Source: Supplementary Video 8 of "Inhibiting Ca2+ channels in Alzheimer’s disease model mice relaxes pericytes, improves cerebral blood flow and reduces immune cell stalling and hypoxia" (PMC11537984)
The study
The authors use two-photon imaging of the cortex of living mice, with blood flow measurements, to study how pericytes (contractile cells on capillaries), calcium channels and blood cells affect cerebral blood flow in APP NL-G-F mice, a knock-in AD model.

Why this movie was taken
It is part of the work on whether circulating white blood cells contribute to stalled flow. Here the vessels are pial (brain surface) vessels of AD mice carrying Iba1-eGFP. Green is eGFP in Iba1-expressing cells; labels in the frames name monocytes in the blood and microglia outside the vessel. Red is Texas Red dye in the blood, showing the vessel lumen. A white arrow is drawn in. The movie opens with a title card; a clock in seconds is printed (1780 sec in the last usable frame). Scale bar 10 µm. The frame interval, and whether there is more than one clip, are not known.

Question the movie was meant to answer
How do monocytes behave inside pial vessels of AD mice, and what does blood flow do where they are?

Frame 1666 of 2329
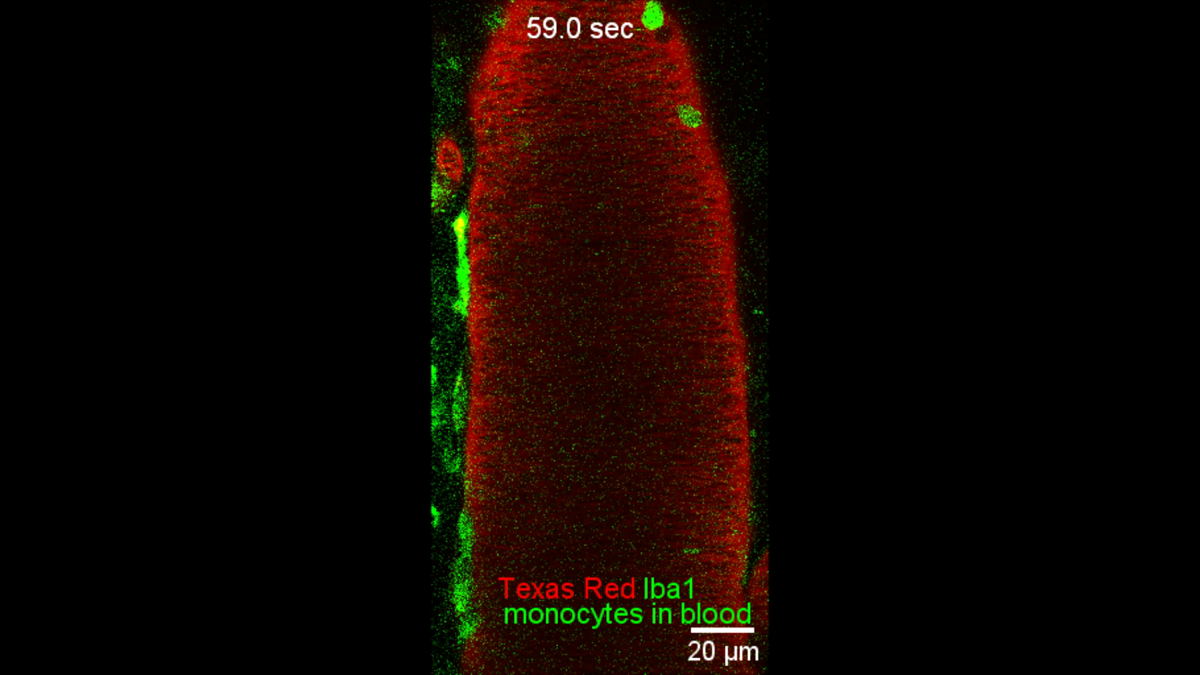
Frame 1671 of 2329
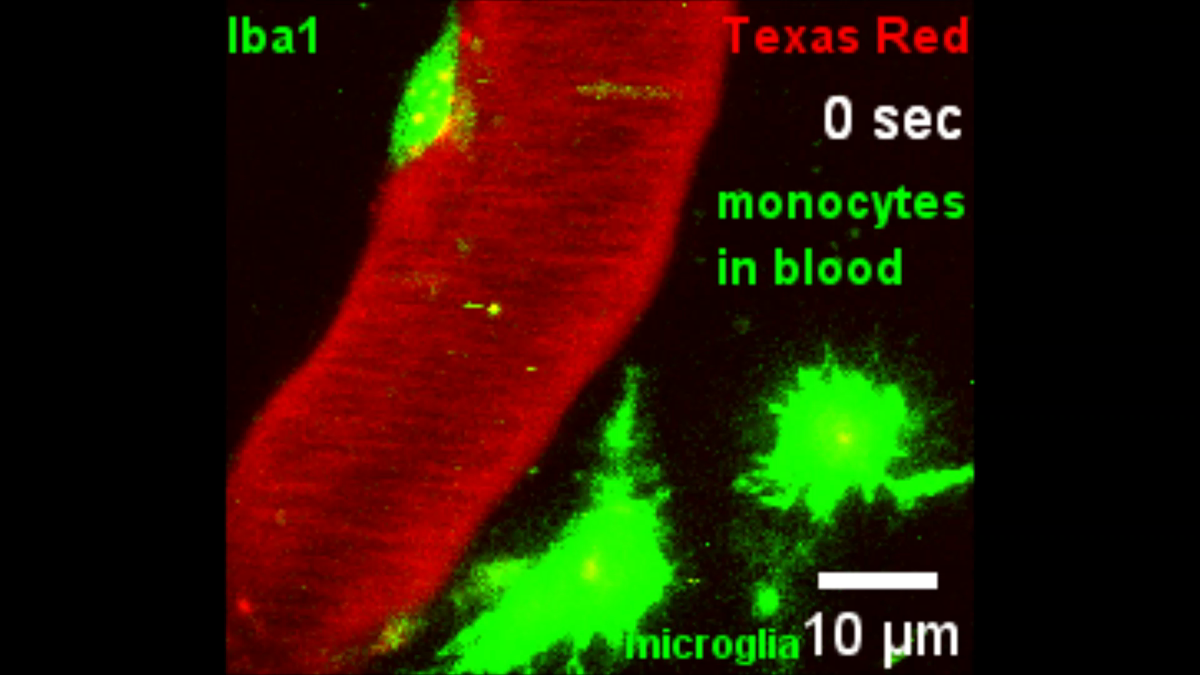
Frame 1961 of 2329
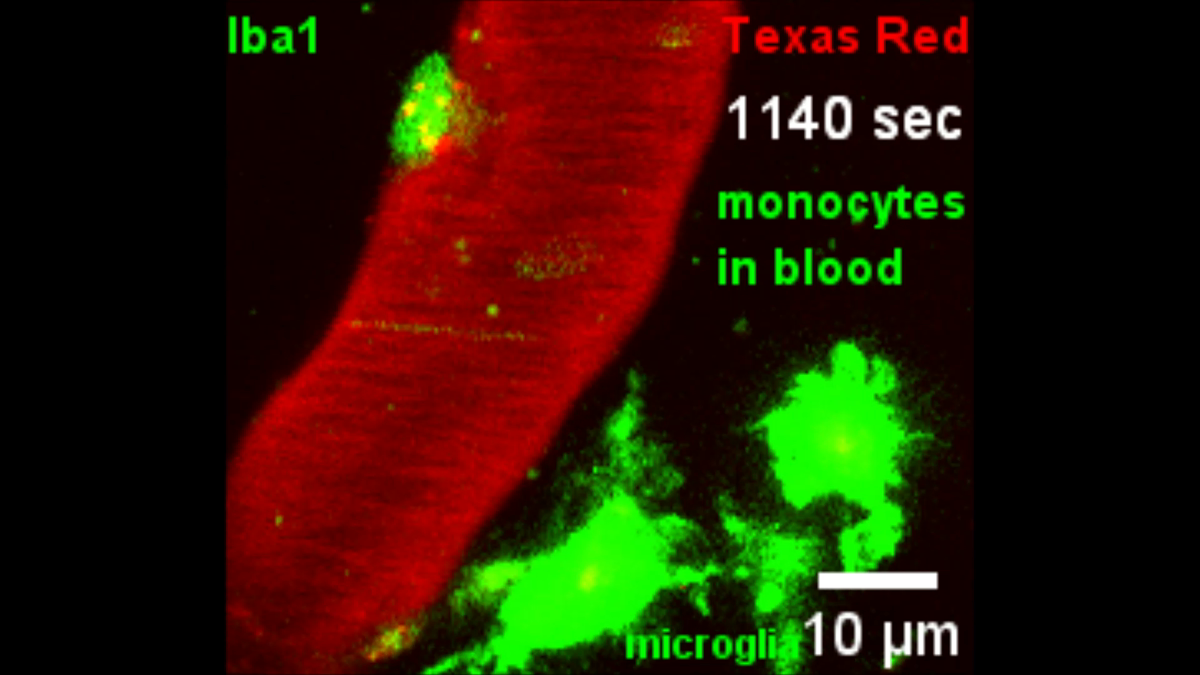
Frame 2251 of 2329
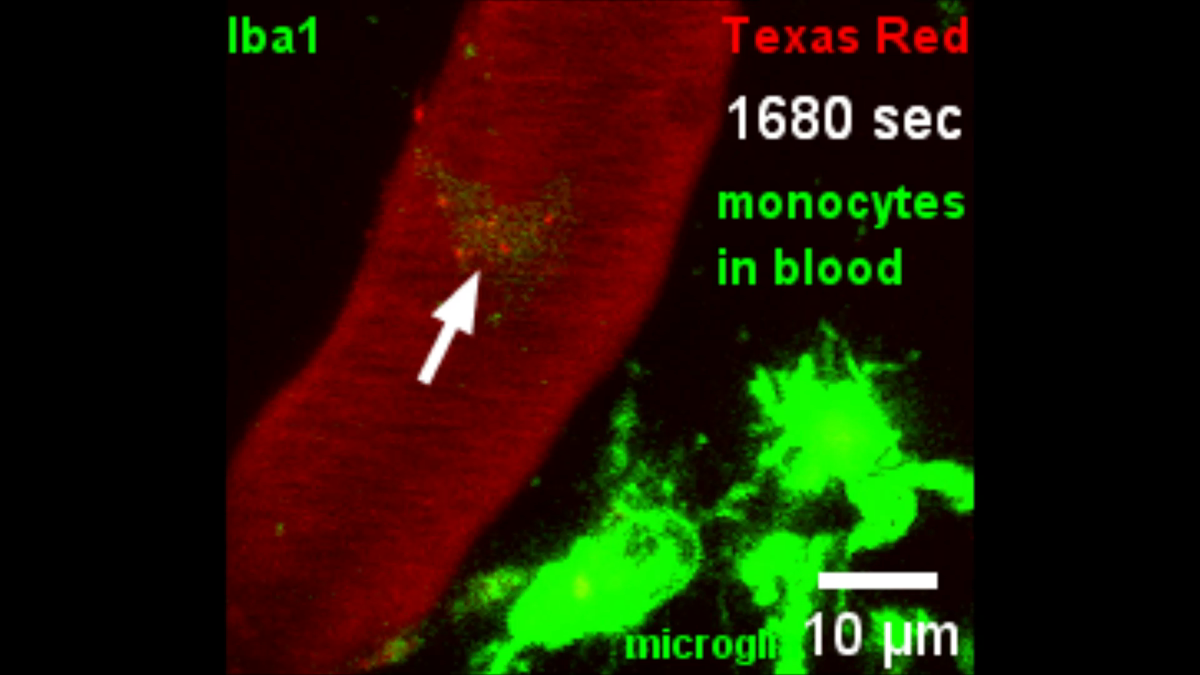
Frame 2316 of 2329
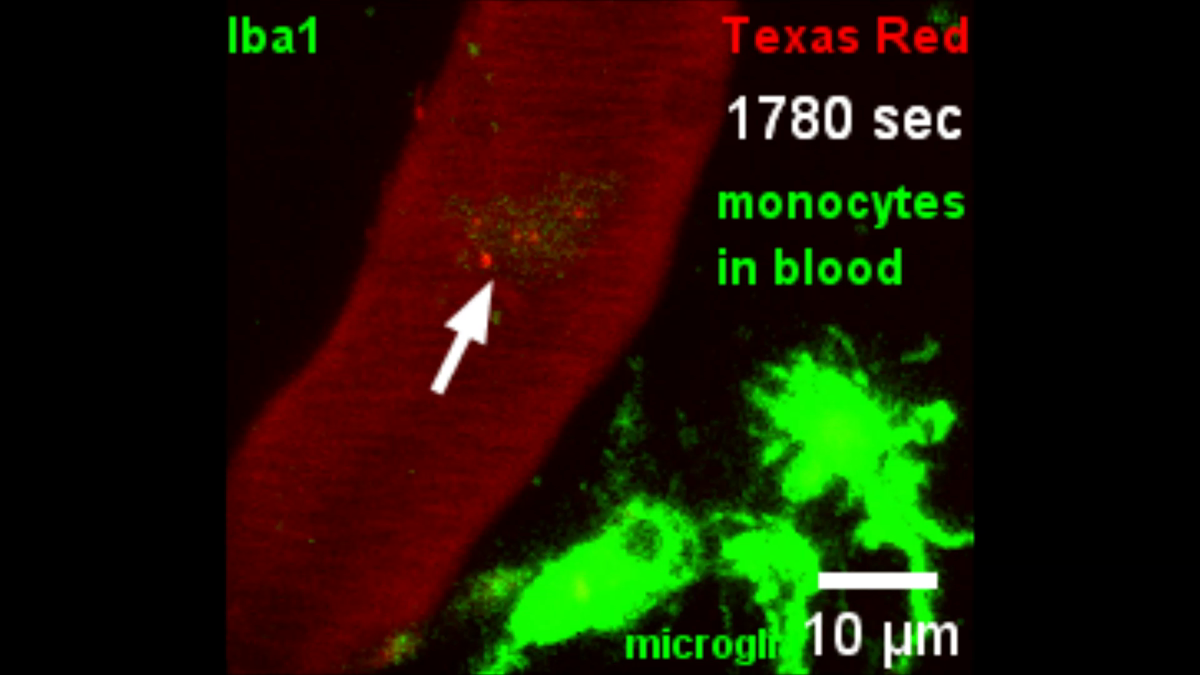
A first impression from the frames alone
The wall cell leaves its site after about 23 min and crawls to the part of the vessel where fixed puncta had sat. Seen: at least two small bright puncta keep their place over the lumen from 0 s to about 1200–1440 s although blood flows, so they are probably attached to the wall. The eGFP wall cell stays put until 1360 s. It then empties its body through a narrow neck, and by 1520–1600 s it lies over or beside the puncta's position; in the coarse sheets they are afterwards hard to separate from the cell. It still carries its own Texas Red-channel puncta. Established: patrolling monocytes and perivascular macrophages both scavenge vessel-associated material. Inference: the cell may be sampling or collecting wall-attached debris or amyloid. A chance route, or loss of the puncta through focal drift, would look the same.

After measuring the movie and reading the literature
Wall cell crawls over specks; collection unproven
In one vein of one mouse, an immune cell that had sat at the vessel edge for about 23 minutes crept past tiny fixed specks; one stayed put, one became too faint to judge, and one vanished as the cell went by, so the film neither shows nor rules out that it collects them.

What could not be tested comes first. There is no amyloid dye, no depth information and only one view every 20 s, so neither the nature of the specks nor their entry into a cell can be shown. One test also went against my first reading, which was that the cell takes nothing.

The clip shows one cell in one vein. The eGFP-bright cell sits at the vessel edge, holding about nine red vesicles. Its upper tail shortens during the first 20 minutes. At about 1380 s it extends a lobe, passes through a neck and spreads over the lumen image at about 3 µm/min. The first reader was right about this, and about small green specks that stay fixed while blood streaks past.

Three specks were clearly touched. B, reached by the cell's front at 1580-1620 s, is still in place afterwards. A, covered from about 1500 s, keeps a quarter of its contrast; seven specks the cell never touched keep 0.19 to 0.66, so A's fading needs no special cause. F, on the cell's flank, holds steady for 1500 s and is gone by 1520 s as the neck passes, while its neighbours E and G survive. That exceeds ordinary fading. F may be material the cell removed, or part of the cell itself, since it touched the cell throughout. D and L, touched in one view each, are nearly gone at the end, but arrows hide much of their record.

A red vesicle at A's site also brightens threefold and moves off with the cell. Vesicles were there earlier, they can drift into focus, and their number does not rise: 9.5 to 6.0 with a scaled threshold. A random placement of the swept outline covers at least one speck in 63% of trials, so reaching A is weak evidence of search.

Identity is open. A dark leukocyte in the same lumen halves the dye signal; this cell hardly changes it. It is therefore flat, out of plane or outside the lumen. The authors call it a monocyte, but a perivascular macrophage would also fit.

The paper reports transient monocyte adhesion without flow block, and its Fig. 5d seems to show this field. Reviews describe monocytes crawling on amyloid-positive veins and carrying amyloid away. What is new here is one departure with one lost speck: a lead for a z-stack with amyloid and CD206 labels, not a finding of scavenging.

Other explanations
1. Cell collects or dislodges wall-bound material. About 15%. For: F vanishes between 1500 and 1520 s beside the retreating neck; a red vesicle at A goes 33 (1640 s), 67 (1680), 102 (1700), then moves off at 108-117; D and L end near zero. Against: B remains; A fades no more than some uncovered specks; no green cargo is followed into the cell; vesicle count does not rise (9.5 to 6.0 with threshold scaled to vessel brightness).
2. F was part of the wall cell (a retraction fibre or contact) and left with it. F touches its flank from the start; correlation of F with flank brightness is 0.37, against -0.21 for E. Plausible; not separable from rival 1.
3. Focus or bleaching alone: about 10%. Explains A and general fading (vessel red 140 to 100), not the abrupt loss of F.
Separate question, side of the wall: blood monocyte on the luminal face, or perivascular macrophage outside. A dark leukocyte in the lumen lowers red to 0.46-0.57 at 1340-1420 s (ordinary box minimum 0.85-0.93). Inside the wall cell the median is 0.88 at 1440 s (ring 1.00) and within about 3% of its ring from 1520 s. So it does not displace dye like that cell; it may be outside, flat, or out of plane. The statistics differ (minimum against median), so this leans against a round cell in the plane and does not prove an outside position.

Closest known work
Nearest opened: PMC4397873, a review from the group behind Michaud et al. 2013 (original not opened): patrolling monocytes adhere to Aβ-rich brain vessels, internalise Aβ microaggregates and carry them into the blood. PMC4753285 (opened) says they crawl on the luminal wall of Aβ-positive veins. Same: AD mouse, vein, crawling phagocyte. Differs: there uptake is claimed; here the specks are unidentified and uptake is not shown.
PMC8485030 (opened): patrolling-monocyte crawling; listed lung and kidney speeds run from 0-1 to about 10 µm/min, so 2.9 fits but is not diagnostic.
PMC13171100 (opened): meningeal and perivascular macrophage Ca2+ in vivo; no cell displacement in the passages read.
PMC5332504: search listing only.
Left as new: one long-seated, vesicle-filled wall cell seen leaving, with one flank speck lost as it passed.

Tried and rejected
- My first draft said the cell takes nothing. Per-speck coverage and photometry overturned this: F is lost.
- Peak tracking was captured by arrows and the bright cell; replaced by masked photometry.
- A fixed threshold exaggerated the fall in vesicle number (9.3 to 4.0); scaled to vessel brightness it is 9.5 to 6.0.
- The dark-cell control found vessel or label edges twice and worked on the third try.
- A check's smaller aperture gave A a late value of 11-25 from 50; a check gives 13.5 from 54.5. Neither separates A from uncovered specks.
- Four searches for motile perivascular macrophages in vivo gave no direct match.

